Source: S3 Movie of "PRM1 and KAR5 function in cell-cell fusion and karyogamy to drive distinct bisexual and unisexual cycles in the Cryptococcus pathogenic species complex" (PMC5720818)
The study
The authors examine cell-cell fusion and nuclear fusion (karyogamy) in two sister species of this yeast-forming fungus, during bisexual reproduction (a with α cells) and unisexual reproduction (one mating type only), using deletion mutants and fluorescently marked strains.

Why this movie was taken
It is part of the work on unisexual reproduction in C. deneoformans, in which yeast cells can switch to growth as hyphae (filaments). Two strains of the same mating type (XL280α), neither carrying a deletion of the genes studied, were mixed and kept together on V8 mating medium for 24 hours at room temperature before filming. One expresses Nop1-GFP (green, nucleolus), the other histone H3-mCherry (red, nucleus). A cell or hypha with both colours would contain markers from both strains. Single panel: confocal time-lapse, fluorescence over a grey image of the cells. The printed clock runs from 0.0 to 29.0 min, 30 frames, about 1 min apart. Scale bar 10 µm.

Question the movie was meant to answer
Do early hyphae come from single cells or from fused cells, judged by the nuclear markers they carry?

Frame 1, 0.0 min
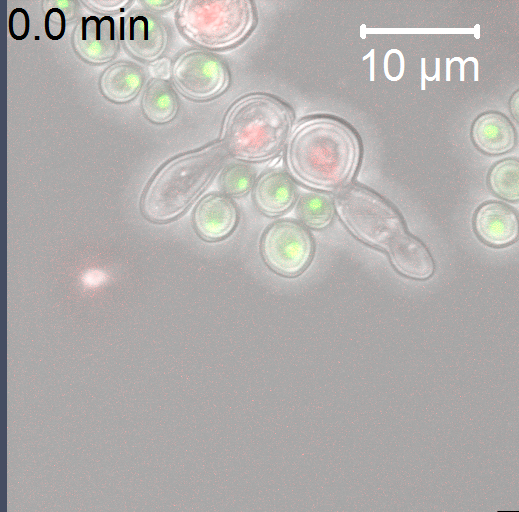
Two marked populations of one mating type (XL280α) share this field, and two cells of the H3-mCherry strain have begun to grow out from the yeast form. *Cryptococcus* normally multiplies by budding. On mating medium, *C. deneoformans* can switch to polarised growth and make hyphae without a partner of opposite mating type. A hypha could start from one cell, or from two same-sex cells that fuse first. The markers separate these routes: histone H3-mCherry labels chromatin and Nop1-GFP the nucleolus, so a fused cell should contain both.

The Nop1-GFP cells are small, round yeast, each with a compact nucleolus, weaker diffuse GFP around it and no obvious outgrowth. The two H3-mCherry cells are larger and each extends an elongated projection through a narrow neck; one projection is constricted partway, probably where a second round of outgrowth began. Chromatin remains in both round mother cells, and neither projection has a clear nuclear signal, so growth has run ahead of nuclear migration. In *Cryptococcus* yeast the nucleus moves into the daughter for mitosis (PMC6392335), so entry may follow.

Nop1-GFP yeast lie against both mothers, yet neither mother nor projection shows a GFP nucleolus or diffuse GFP. That favours single-cell origin. In this study's fused a–α pair, both nuclei carry GFP nucleoli, so a fused cell here would be expected to show GFP in the nucleus already in view, not only in one hidden out of focus.

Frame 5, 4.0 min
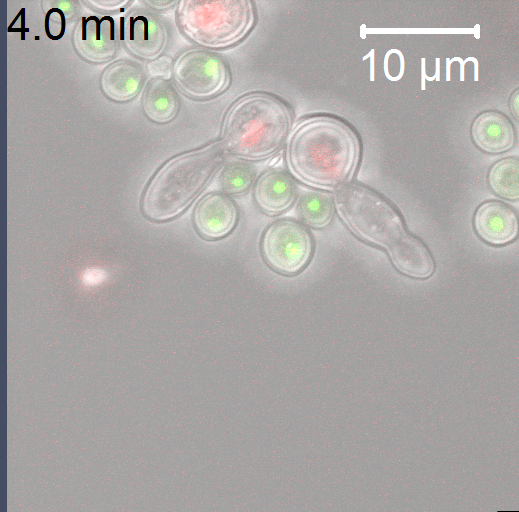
The left mother cell's nucleus is being drawn out along the axis leading to its projection, but it has not gone through the neck. Its H3-mCherry chromatin changes from a rounded patch to a streak that points at the neck, reaches closest at about 1 to 2 min, then sits slightly farther back, still elongated, by 4 min. Such back-and-forth probably reflects pulling on the nucleus by cytoplasmic microtubules and dynein, which position the nucleus in budding *Cryptococcus* (PMC6392335). Tilting of the nucleus or early chromatin condensation could contribute to the shape.

The right mother's chromatin stays broad and diffuse but also moves along its own neck axis. It pulls back by about 0.6 µm at 1 min, then stretches toward the neck and reaches close to its base at 2 to 3 min, before easing back to where it began by 4 min. Both nuclei are therefore already making short approaches to their necks. Neither projection lengthens measurably, although granules inside them change position, so their cytoplasm remains active.

Nop1-GFP nucleoli stay within the small yeast, and neither filamenting cell gains one, so there is still no sign of fusion.

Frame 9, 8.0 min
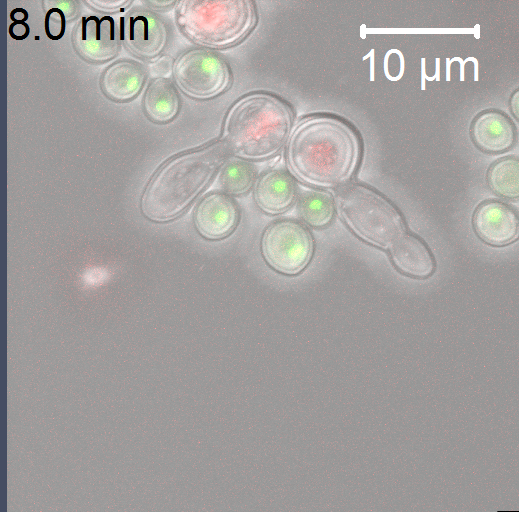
Both filamenting cells still hold their nuclei in the mother, and both nuclei have backed away from the necks. The left mother's H3-mCherry chromatin stays near the neck side until about 6 min, then shifts toward the far side by 7 to 8 min, still elongated. Because the streak persists during retreat, forward pulling alone does not explain its shape; vacuoles squeezing the nucleus or pulling from both ends are possible. The right mother's chromatin draws in from the neck side to a rounder, central patch by 7 min. Changing microtubule forces probably move these nuclei, although vacuole rearrangement or nuclear rotation through the focal plane could contribute. Neither shows clear mitotic condensation or separation.

Neither projection lengthens measurably. In the small yeast beside the left neck, the Nop1-GFP nucleolus travels from the far side to the side facing the mother but stays inside its own wall. This is nuclear movement or rotation, not transfer, so single-cell origin remains favoured.

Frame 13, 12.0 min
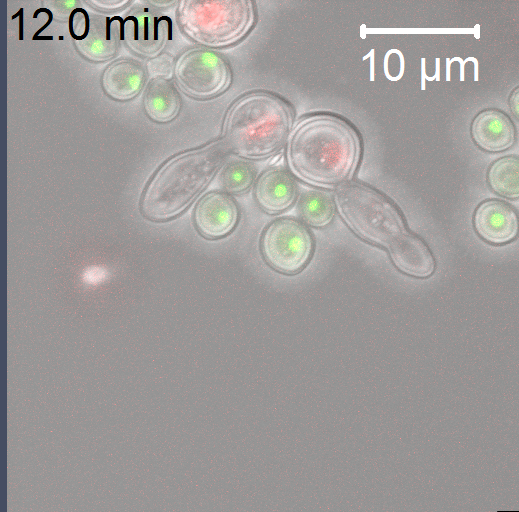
Neither filamenting cell has sent its nucleus into the projection; both nuclei keep changing position and shape inside the mothers. The left mother's nucleus makes a brief move of about 0.6 µm back toward its neck at 9 min and loses that ground by 10 min. Its H3-mCherry chromatin is then broad and lobed around 10 min, and narrows by 12 min to a tighter streak still aligned with the neck. That could be reorientation, or the start of chromosome condensation, but without separating masses it is not evidence of mitosis. The right mother's chromatin shifts from the centre to the side away from the other mother, nearer its own neck, partly reversing the earlier retreat. This to-and-fro fits a nucleus under competing microtubule forces and crowded by vacuoles, rather than steady migration.

In the left projection, bright granules, perhaps vesicles or lipid droplets, line up along its length around 10 min and then scatter. Its cytoplasm is therefore active, though the tip does not measurably advance.

The Nop1-GFP nucleolus beside the left neck moves back toward the middle of its yeast, further supporting motion within that cell. Neither filamenting cell acquires a GFP nucleolus.

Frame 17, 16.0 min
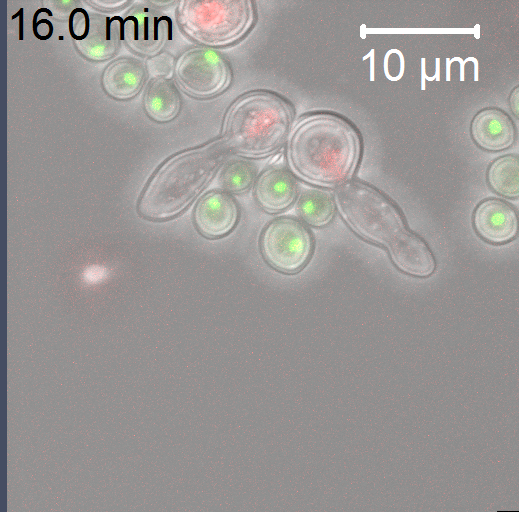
The left projection starts to grow at its tip, while the right mother's nucleus moves to its neck. The left tip was still until about 12 min and has since advanced about 0.3 µm, mainly at one corner of its blunt end, whereas the far sides of neighbouring yeast stay in place. Growth is thus polarised to a small area of the wall and proceeds with no nucleus in the projection. The right tip shows no measurable growth.

From about 14 min the right mother's H3-mCherry chromatin slides toward the projection, and by 16 min part of it tapers to the neck base. That shape suggests a pull from the neck side, probably by microtubules and dynein, but no chromatin has crossed, and the earlier approach and retreat caution against calling this committed migration.

The left mother's streak broadens by 14 min and shortens briefly at 15 min; by 16 min it lies only slightly farther from its neck. This weakens the idea that the 12 min streak was early chromosome condensation; reorientation or deformation fits better. Granules gather in its neck around 14 to 15 min, so cytoplasm there is mobile without the nucleus and may be supplying the tip.

In the yeast beneath the left projection, the Nop1-GFP nucleolus swings across the cell but stays inside. Neither filamenting cell gains one, so single-cell origin remains favoured.

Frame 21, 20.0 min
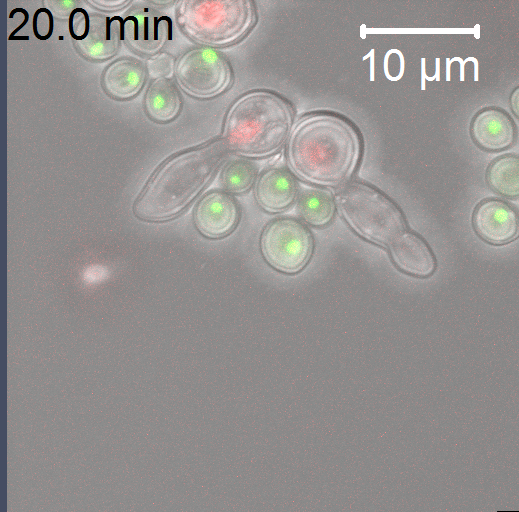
The two nuclei have swapped behaviour, and the left projection keeps growing. The left mother's H3-mCherry chromatin travels about 1.7 µm to its neck between 16 and 19 min, then stays at the neck entrance as a compact, elongated mass. Behind it, clear folded compartments, probably vacuoles, become more visible. They might push the nucleus forward or simply fill the space it left; pulling by dynein on microtubules remains plausible. No chromatin is clearly inside the projection.

The right mother's chromatin makes its closest approach at 17 to 18 min, when a faint tail reaches the neck opening, then withdraws about 1.5 µm to the cell centre and rounds up by 20 min. The approach at 16 min was therefore not committed migration. Opposite movements in neighbouring cells argue against stage drift and suggest each cell positions its nucleus independently.

The left tip advances about 0.45 µm, roughly 0.1 µm per minute and faster than in the previous interval, and the blunt end becomes more pointed. Its growth and the nucleus's arrival at the neck overlap in time, but tip growth began first, so the nucleus need not be at the neck for it. The right tip shows no clear extension. Nop1-GFP nucleoli remain within their yeast, so there is still no evidence of fusion.

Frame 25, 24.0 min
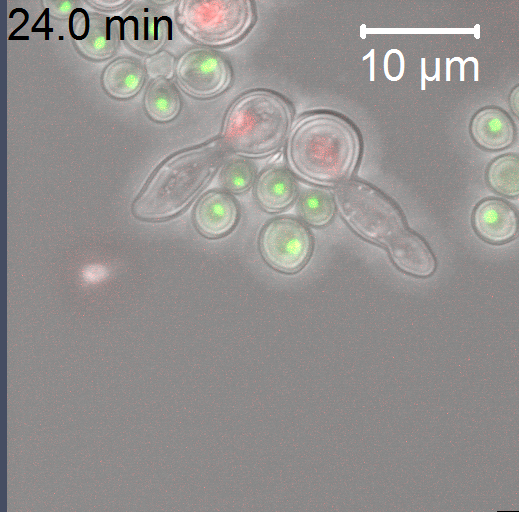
Both mother cells now hold chromatin at the neck side, but neither nucleus has clearly entered its projection. The left nucleus eases back and spreads across the mother at 21 to 22 min, then returns; by 24 min its H3-mCherry signal lies against the neck-side wall and tapers into the neck base. The right nucleus stretches toward its own neck from 22 min and reaches close to the base by 23 min, with a tail still there at 24 min while most chromatin remains central. This is its third approach, after those at 2 to 3 min and 16 to 18 min, and it suggests repeated pulling toward the neck, probably by microtubules and dynein, with retention or an opposing force preventing entry. The alternation seen at 20 min was therefore temporary.

A granular, elongated compartment becomes clearer inside the left projection. It lacks H3-mCherry, so it is more likely a vacuole or other organelle than a nucleus. The left tip's growth slows sharply, to about 0.1 µm over these 4 min, even with the nucleus beside the neck; the right tip does not advance convincingly.

Beside the left neck, the Nop1-GFP nucleolus swings toward the filamenting cell by 22 min and back by 24 min, always within its yeast; there is still no sign of fusion.

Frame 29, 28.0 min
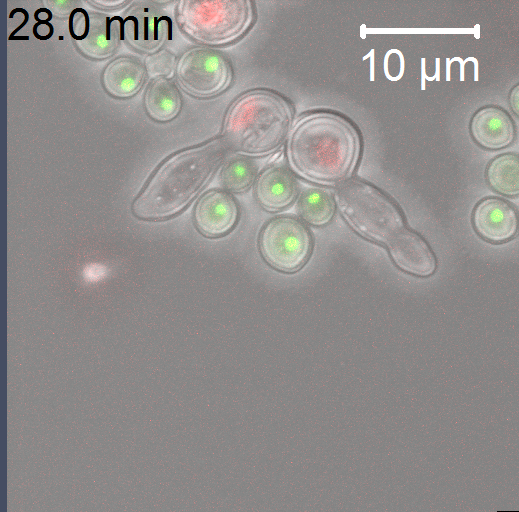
Both nuclei give up their approach to the necks, and both projections remain without visible chromatin. The left mother's H3-mCherry signal leaves the neck base after 24 min and by 28 min forms a band along the adjacent wall, its bulk shifted away from the neck. Folded compartments, probably vacuoles, occupy the rest of the cell and may press the nucleus against the cortex; microtubules sliding along the cortex could also stretch it. The right nucleus keeps its tail at the neck base until about 27 min, then rounds up by 28 min. In vegetatively budding *Cryptococcus*, a nucleus at the neck goes on to divide and segregate in about 6 to 7 min (PMC11142667). Repeated approach and retreat here suggests searching or weakly anchored nuclei, perhaps not yet in mitosis.

Neither tip measurably advances. Beside the left neck, the Nop1-GFP nucleolus crosses to the mother-facing side but stays within its yeast. At 28 min the nucleolus beside the right neck gains a brighter mCherry-channel spot, absent at 27 min. A weak version lies on every Nop1-GFP nucleolus, even far from H3-mCherry cells, so the spot alone is not evidence of transfer.

Both filamenting cells still carry only H3-mCherry, which favours single-cell origin. However, an earlier fusion between two H3-mCherry cells would look the same, and two examples cannot establish how often each route is used.

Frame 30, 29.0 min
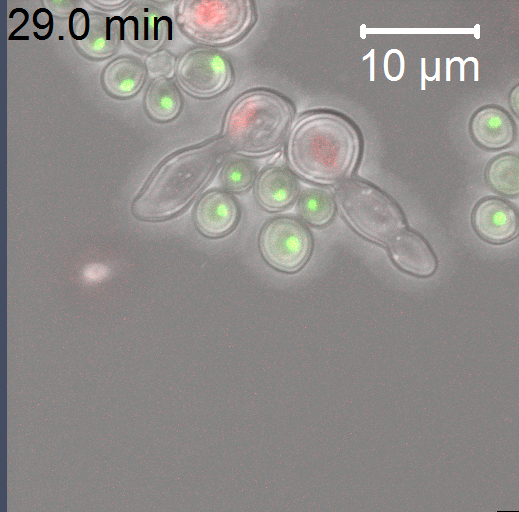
Both nuclei end the movie still in their mother cells, so nuclear movement has not become entry into the hyphal projection within 29 min. The right mother's H3-mCherry chromatin moves slightly back to the cell centre and lengthens along the axis toward its neck, without reaching it. The left mother's stays against the neck-side wall while the folded compartments beside it, probably vacuoles, rearrange. Neither nucleus separates into two masses, and neither tip advances measurably.

Nop1-GFP nucleoli shift by a fraction of a micrometre to about half a micrometre within several yeast, including one that does not touch either filamenting cell. Such motion is therefore probably routine nuclear repositioning rather than a response to a filamenting neighbour.

No GFP nucleolus appears in either filamenting cell by the end, so these early hyphae most likely arose from single cells. Because both projections had formed before filming, their initiation was not seen, and fusion between two H3-mCherry cells followed by nuclear fusion or loss remains possible.

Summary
*C. deneoformans* yeast can switch to polarised growth on mating medium, and here two large H3-mCherry cells had already done so before filming. Growth had outrun nuclear migration: at 0 min chromatin lay in each mother, with none visible in either projection, and this was still so at 29 min. Both nuclei repeatedly approached their necks and withdrew. The right came close at 2–3 min, at 16–18 min and again at 23–27 min, returning toward the centre each time. The left pointed at its neck at 1–2 min, retreated by 8–16 min, reached the neck area by 18–25 min and then spread along the adjacent wall. Microtubule–dynein pulling and vacuole crowding are plausible causes, but neither was labelled. No nucleus divided.

The left tip grew about 1.0 µm in all, and about three quarters of that came between 12 and 21 min, at roughly 0.09 µm per minute; before and after, it was almost still. The right tip changed by about 0.2 µm at most, near measurement error. Nop1-GFP nucleoli moved only within their own yeast.

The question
Partly. Both filamenting cells carry H3-mCherry chromatin and no detectable Nop1-GFP, nucleolar or diffuse, in any frame from 0 to 29 min, although Nop1-GFP yeast touch both. In this study's fused a–α pair, GFP nucleoli appear in both nuclei, so the H3-mCherry nuclei in view here would be expected to gain the marker after fusion. These hyphae therefore most likely arose from single cells, without fusion to the other marked strain. This agrees with reports that solo unisexual hyphal growth can proceed without cell fusion (PMC6772093). The frames at 0 and 29 min show it best; intermediate frames show that nucleolar movement beside the necks never became transfer.

The answer is incomplete because initiation preceded filming and fusion between two H3-mCherry cells would be invisible. A very recent fusion, or a GFP nucleus lost early, could also escape notice. Two cells cannot show how often each route is used.

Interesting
First, both nuclei approach their necks without entering. In vegetatively budding *Cryptococcus*, a nucleus at the neck divides and segregates within about 6–7 min (PMC11142667). Entry may need a cell-cycle signal, such as mitotic onset, or a neck barrier may hold them back. The movement is clear; the cause is a guess. Tubulin and spindle-pole markers, dynein mutants or microtubule depolymerisation, filmed for several hours, would test this.

Second, the left projection grows in a burst, and its blunt end becomes narrower and tapered as it does so, mainly between 12 and 21 min. It may be refocusing growth from a swollen bud-like form to a hyphal tip. The burst and shape change are clear; their meaning is less sure. Labelled Cdc42 or actin with a pulse of wall dye would show where growth occurs.

Third, the filamenting mothers are about 6 µm across, whereas most Nop1-GFP yeast are about 3–5 µm. A third large H3-mCherry cell shows no projection within view. In *C. neoformans* grown at 37 °C, only enlarged, G2-arrested cells made hyphae, and their nuclei were larger and more diffuse (PMC3642078). G2 arrest could therefore explain the size here, as could endoreplication, prolonged growth before filamentation, or a strain difference; confidence is low with so few cells. DNA content measurements and swapping the markers between strains would separate these.

